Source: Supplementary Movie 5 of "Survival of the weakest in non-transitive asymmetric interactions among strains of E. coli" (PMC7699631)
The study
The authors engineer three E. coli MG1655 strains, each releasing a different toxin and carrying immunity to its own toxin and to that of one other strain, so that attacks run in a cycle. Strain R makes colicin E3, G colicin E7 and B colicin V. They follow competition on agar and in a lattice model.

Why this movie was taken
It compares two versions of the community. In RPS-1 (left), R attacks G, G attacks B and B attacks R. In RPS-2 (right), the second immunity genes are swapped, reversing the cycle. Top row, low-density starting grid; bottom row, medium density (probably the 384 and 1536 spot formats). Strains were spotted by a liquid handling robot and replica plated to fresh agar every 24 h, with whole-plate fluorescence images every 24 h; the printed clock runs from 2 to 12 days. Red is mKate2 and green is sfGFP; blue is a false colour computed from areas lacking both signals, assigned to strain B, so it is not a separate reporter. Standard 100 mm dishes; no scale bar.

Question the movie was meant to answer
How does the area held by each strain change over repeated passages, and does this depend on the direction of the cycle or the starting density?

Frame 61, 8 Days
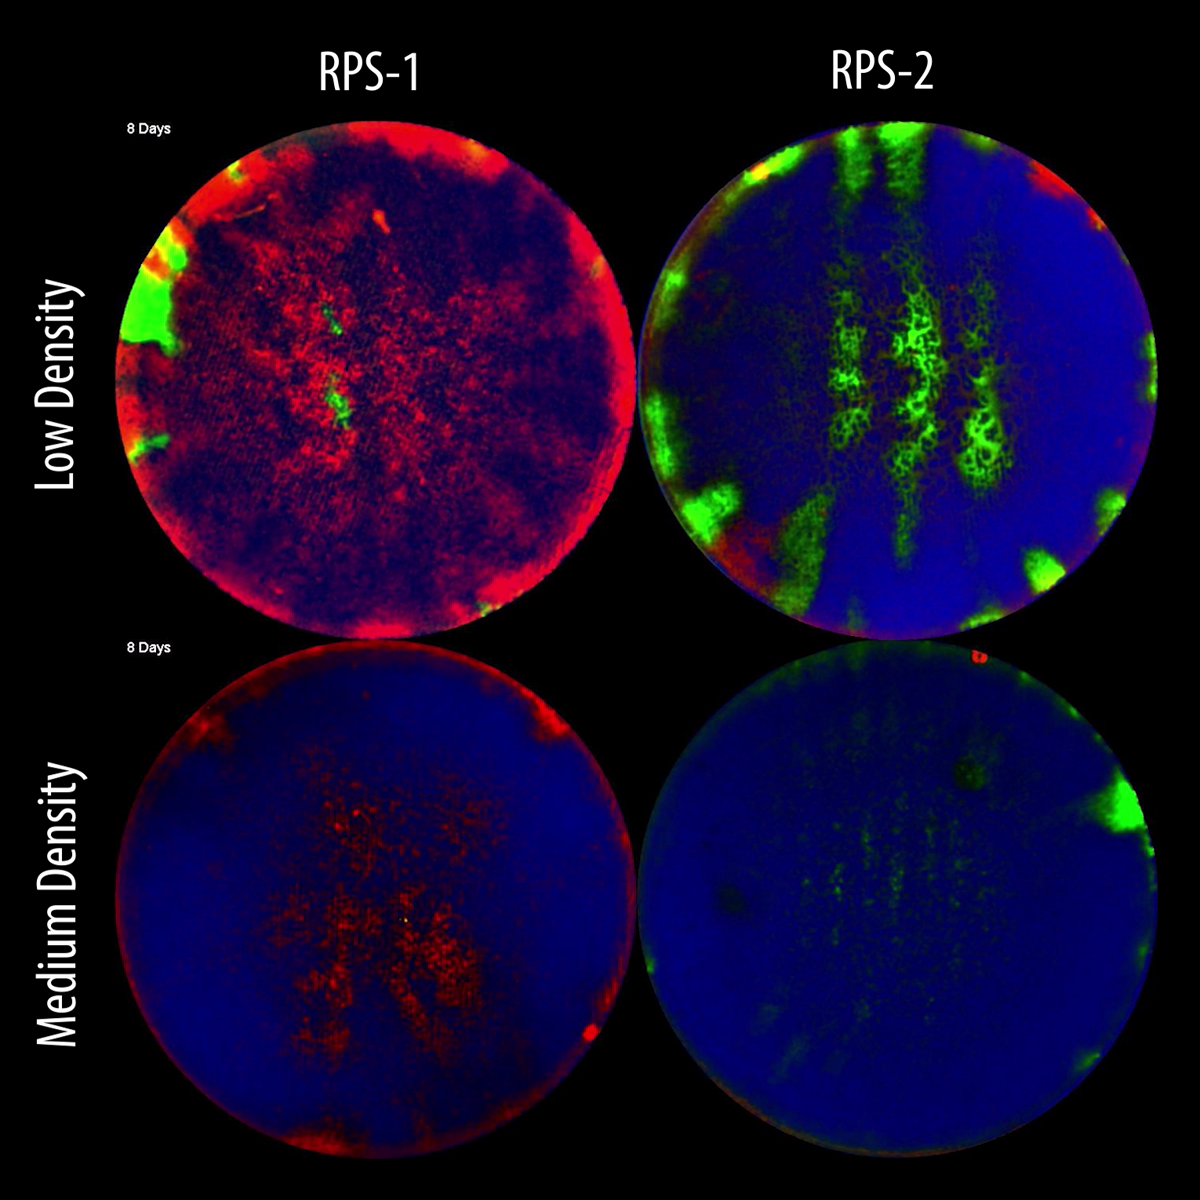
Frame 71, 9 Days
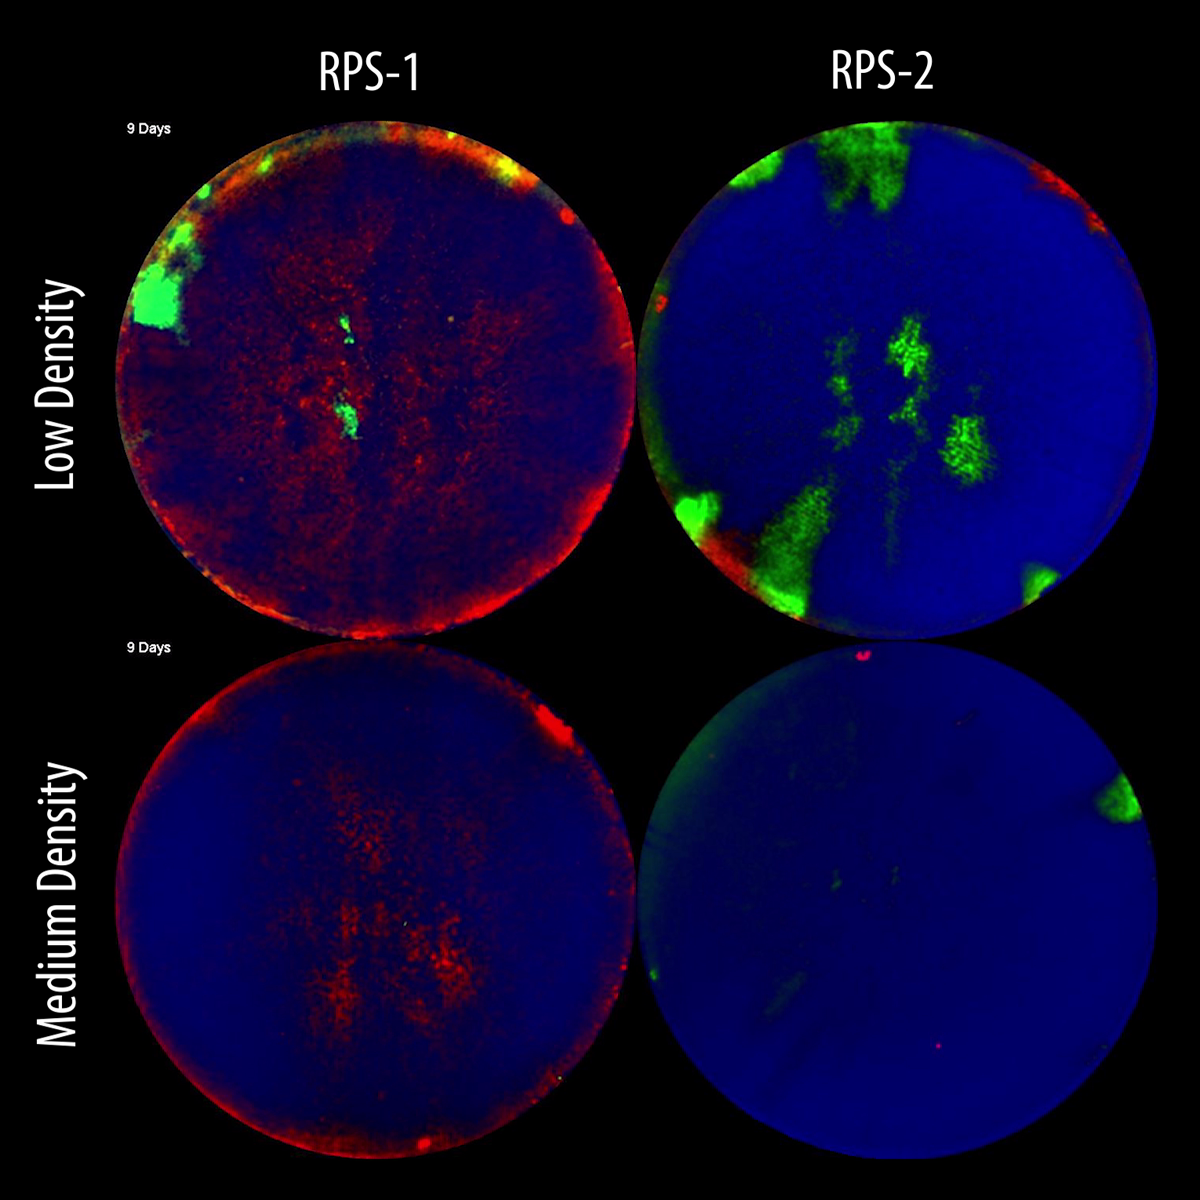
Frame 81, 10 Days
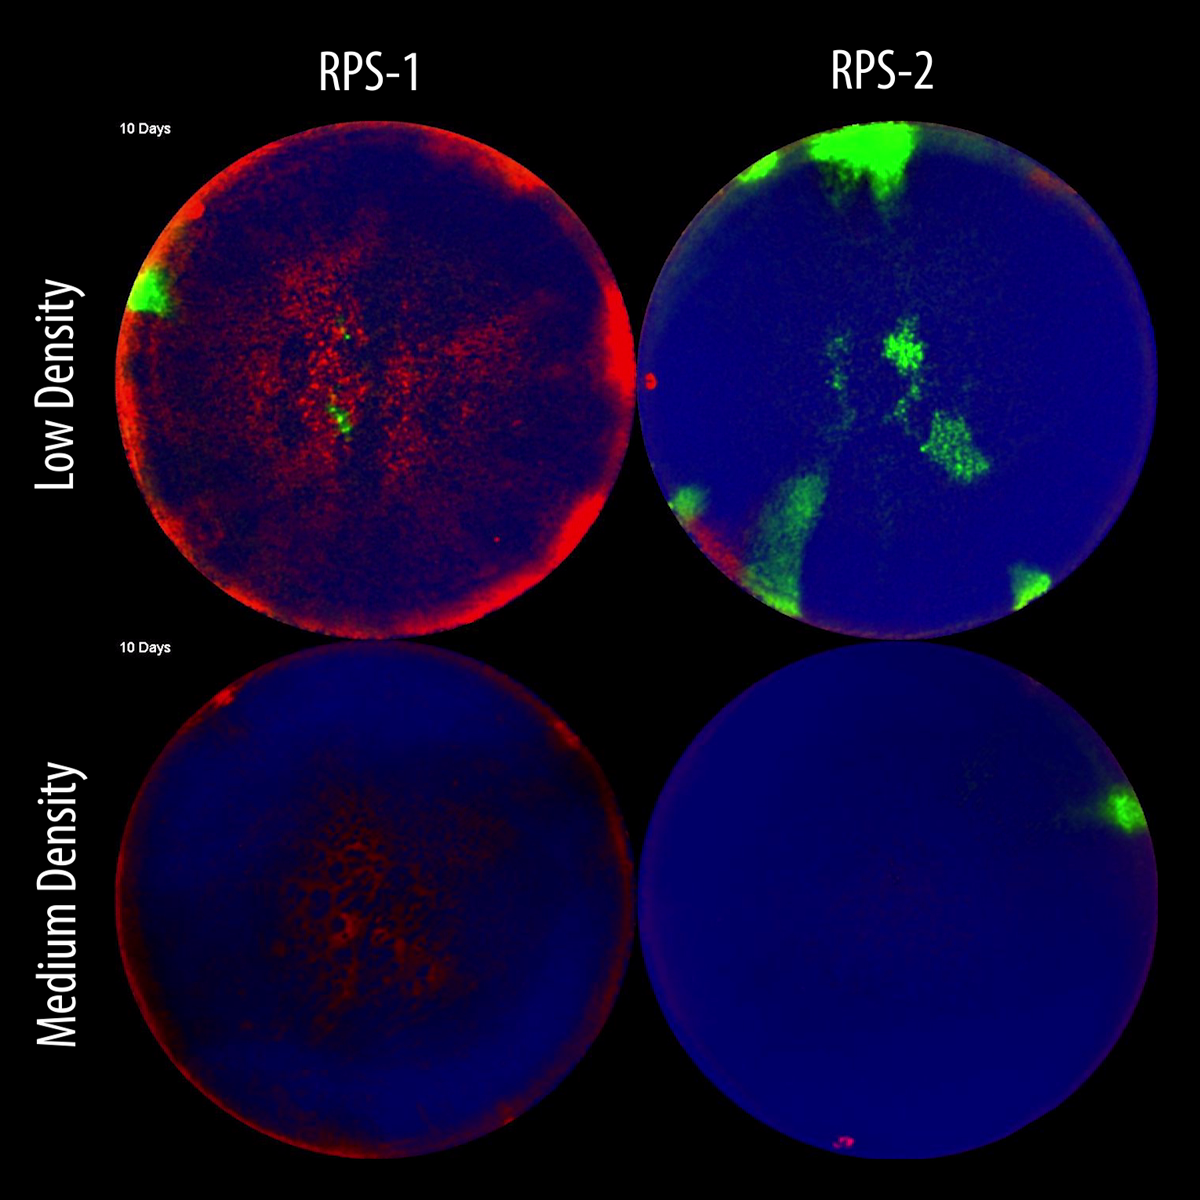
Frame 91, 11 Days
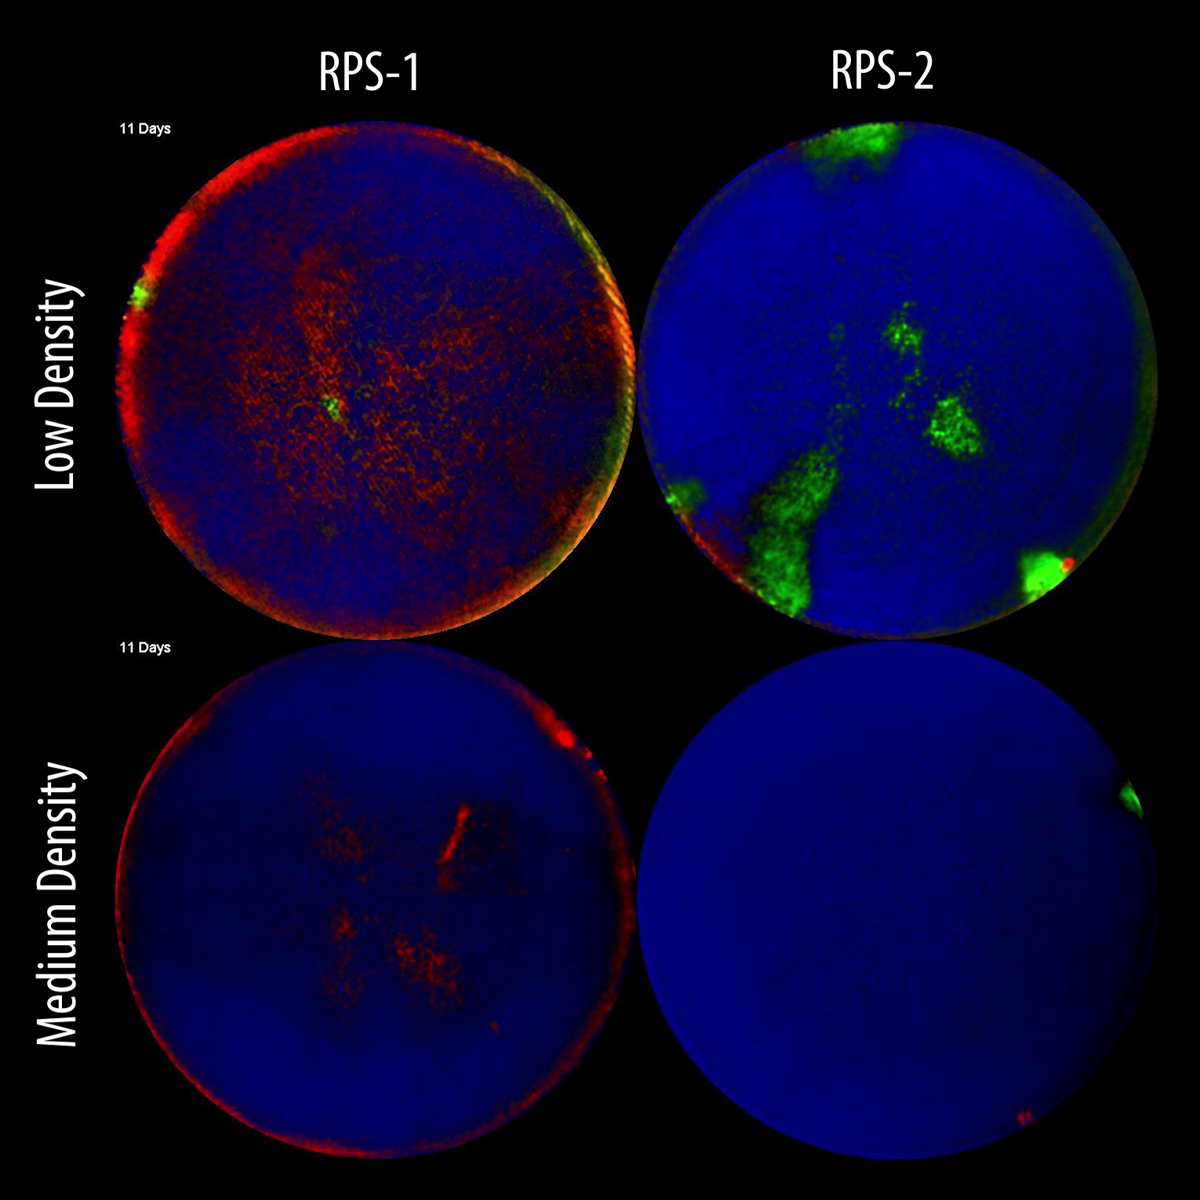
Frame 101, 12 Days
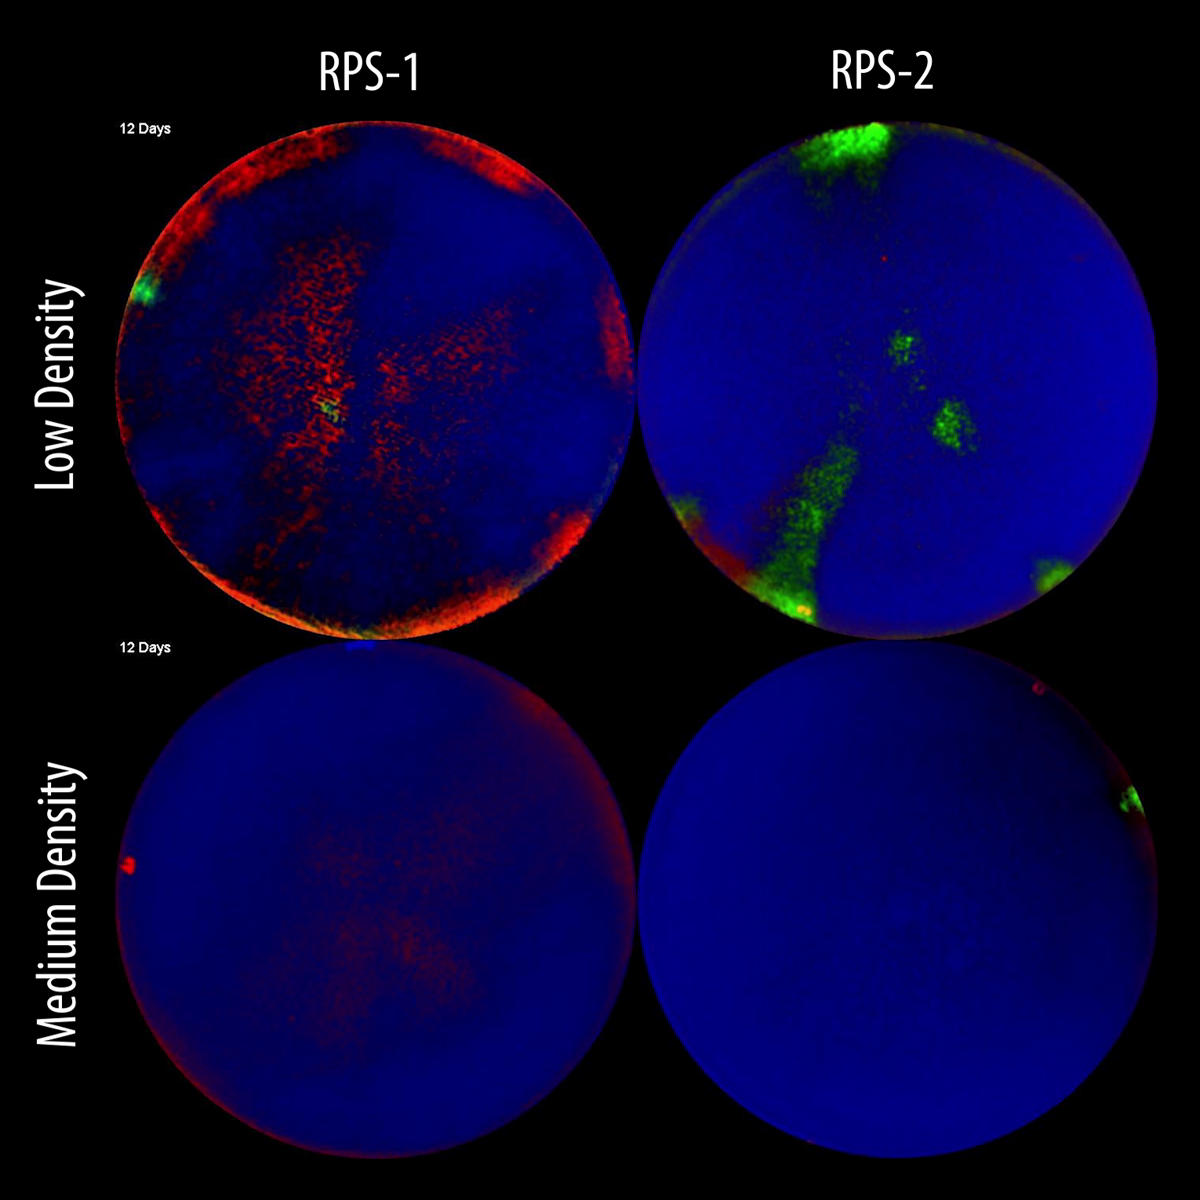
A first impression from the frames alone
G gains or holds ground only as a wedge beside R while its columns elsewhere collapse. Seen: G is a weak strand in this sector on days 6-7. On day 8 it is a distinct wedge, it stays broad through day 11 and narrows on day 12. Over the same passages G's central columns break into islands. Known from the design: in RPS-2, R attacks B and B attacks G. Inference: R may clear or poison B along this border, so that G is sheltered by its own prey, a local indirect protection that area totals cannot show. Against it: other G rim patches also persist without visible R beside them, and brightness scaling varies by day.

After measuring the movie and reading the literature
One green wedge outlasts its neighbours
On one plate, one of two patches of a green strain touching its red victim widened while the other nearly vanished, so contact with the victim alone does not protect green, and why the wedge lasted was not tested.

No test of the proposed cause can be run from this movie: it shows one wedge on one plate, with no G-only or E3-null control, and the experiment was executed once. The claim that G gains or holds only beside R came out against. Of two G patches touching the same R patch, one widened and the other fell from 163 to 14 mm2 over days 5-12. Top G, with no R within 19 mm on days 9-10, rose from 170 to 306 mm2 over days 7-10 before falling to 127.

The wedge itself is real. It is the remains of a day-5 column that thinned to day 7 and then covered 74, 142, 213, 209, 271 and 223 mm2 on days 7-12, while central G fell from 448 to 126. Central G also rose on day 8, so display gain may share in that step. Of five late G groups, the wedge alone did not retreat net over days 8-12.

In RPS-2, B kills G and G kills R, so G may simply have spread into its prey. From day 8 to 11 the R-facing edge advanced 1.3-3.1 mm and the B-facing edge 0.4-1.7 mm, with the R side ahead in 4 of 5 registrations. Ground it gained was redder beforehand than the B lawn. But the R-facing edge moved back in 2 of 4 passages, its net gain to day 12 was at most 1.0 mm in those registrations, and the image shift corrected on day 9 was as large as the advance. R area in the sector did not fall steadily. Invasion of prey is my first choice at about 45%; rim, size and transfer effects are close behind.

Shelter by R is not excluded. The wedge's B-facing edge held to day 12 in all five registrations while the other flank and top G retreated. Yet that edge lies on the far side from R, and rotation-only registration shows it retreating. Movie 1 contains a loosely analogous R+G pair in a B lawn, with inconsistent counts.

The paper prints the wedge without comment in Supplementary Fig. 8c and describes sequential local invasion for RPS-1 (Supplementary Fig. 2c). Shielding by a third E. coli strain is known (PMC4032534). What remains new is one unremarked instance. Replicated G+R and G-only patches in B, with an E3-null R, would decide it.

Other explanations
1. Rim, patch size, transfer smear: large rim masses last, replica plating shifts or spreads cells. For: top and bottom-right G also last and transiently gain without lasting R; widths go up and down by several mm per passage; shifts reach 11-20 px. Against: the wedge alone did not retreat by day 12. About 30%.
2. Shelter by prey (R2 clears or poisons B2). For: the wedge's B-facing edge held within -0.2 to +0.8 mm to day 12 in 5 of 5 rotation-plus-shift registrations while the other flank and top retreated. Against: that edge is on the far side from R; 1 of 2 R-touching flanks collapsed; rotation-only registration shows retreat. Untested. About 15%.
3. Display scaling only. For: centre rises on day 8. Against: day 9 growth while other regions fall, and the wedge at three thresholds. About 10%.

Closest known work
PMC7699631 (opened) is nearest: same plate printed, and sequential local invasion described for RPS-1. What is left is an unremarked RPS-2 instance with edge measurements; no mechanism.
PMC4032534 (passages opened): in E. coli range expansions dense resistant cells shield sensitive cells from a colicin producer. Same: a third strain protects a victim. Differs: the shield is not the victim's prey and does not attack.
PMC7870943 (passages opened): side-by-side printing gives refuges, as cells nearest a colicin producer mop up toxin. Differs: clonemates protect.
PMC6865335 (passages opened): a resistant strain did not wall off a sensitive one, though some protection remained. Differs: wild, non-cyclic strains.
PMC10024984 (passages opened): diffusion and nutrients set E. coli cyclic coexistence; nothing on this border in the passages read.

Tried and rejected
Patch distance to the nearest R: day 8 unusable, background red passes the threshold everywhere. Rotation-only registration: correlations 0.53-0.80, barely above unshifted; disagrees with the fuller one on the B-facing edge. Leave-one-landmark-out registrations: without the centre, the R-side excess disappears (1.3 against 1.7 mm). My earlier statements that growth was sustained only in the wedge, and that G gains only from R, are withdrawn: top G rose to day 10 without nearby R, and the R-facing edge moved back in 2 of 4 passages. Medium-density RPS-2 G patch fell 37 to 6 mm2, days 5-12: consistent with loss without R, but a different plate, small patch, and a faint red rim on day 12. Movie 1 count of R near G: last frame 20.4 of 416 mm2 near G against 8.9 elsewhere; the frame before 5.4 against 17.4; only suggestive.

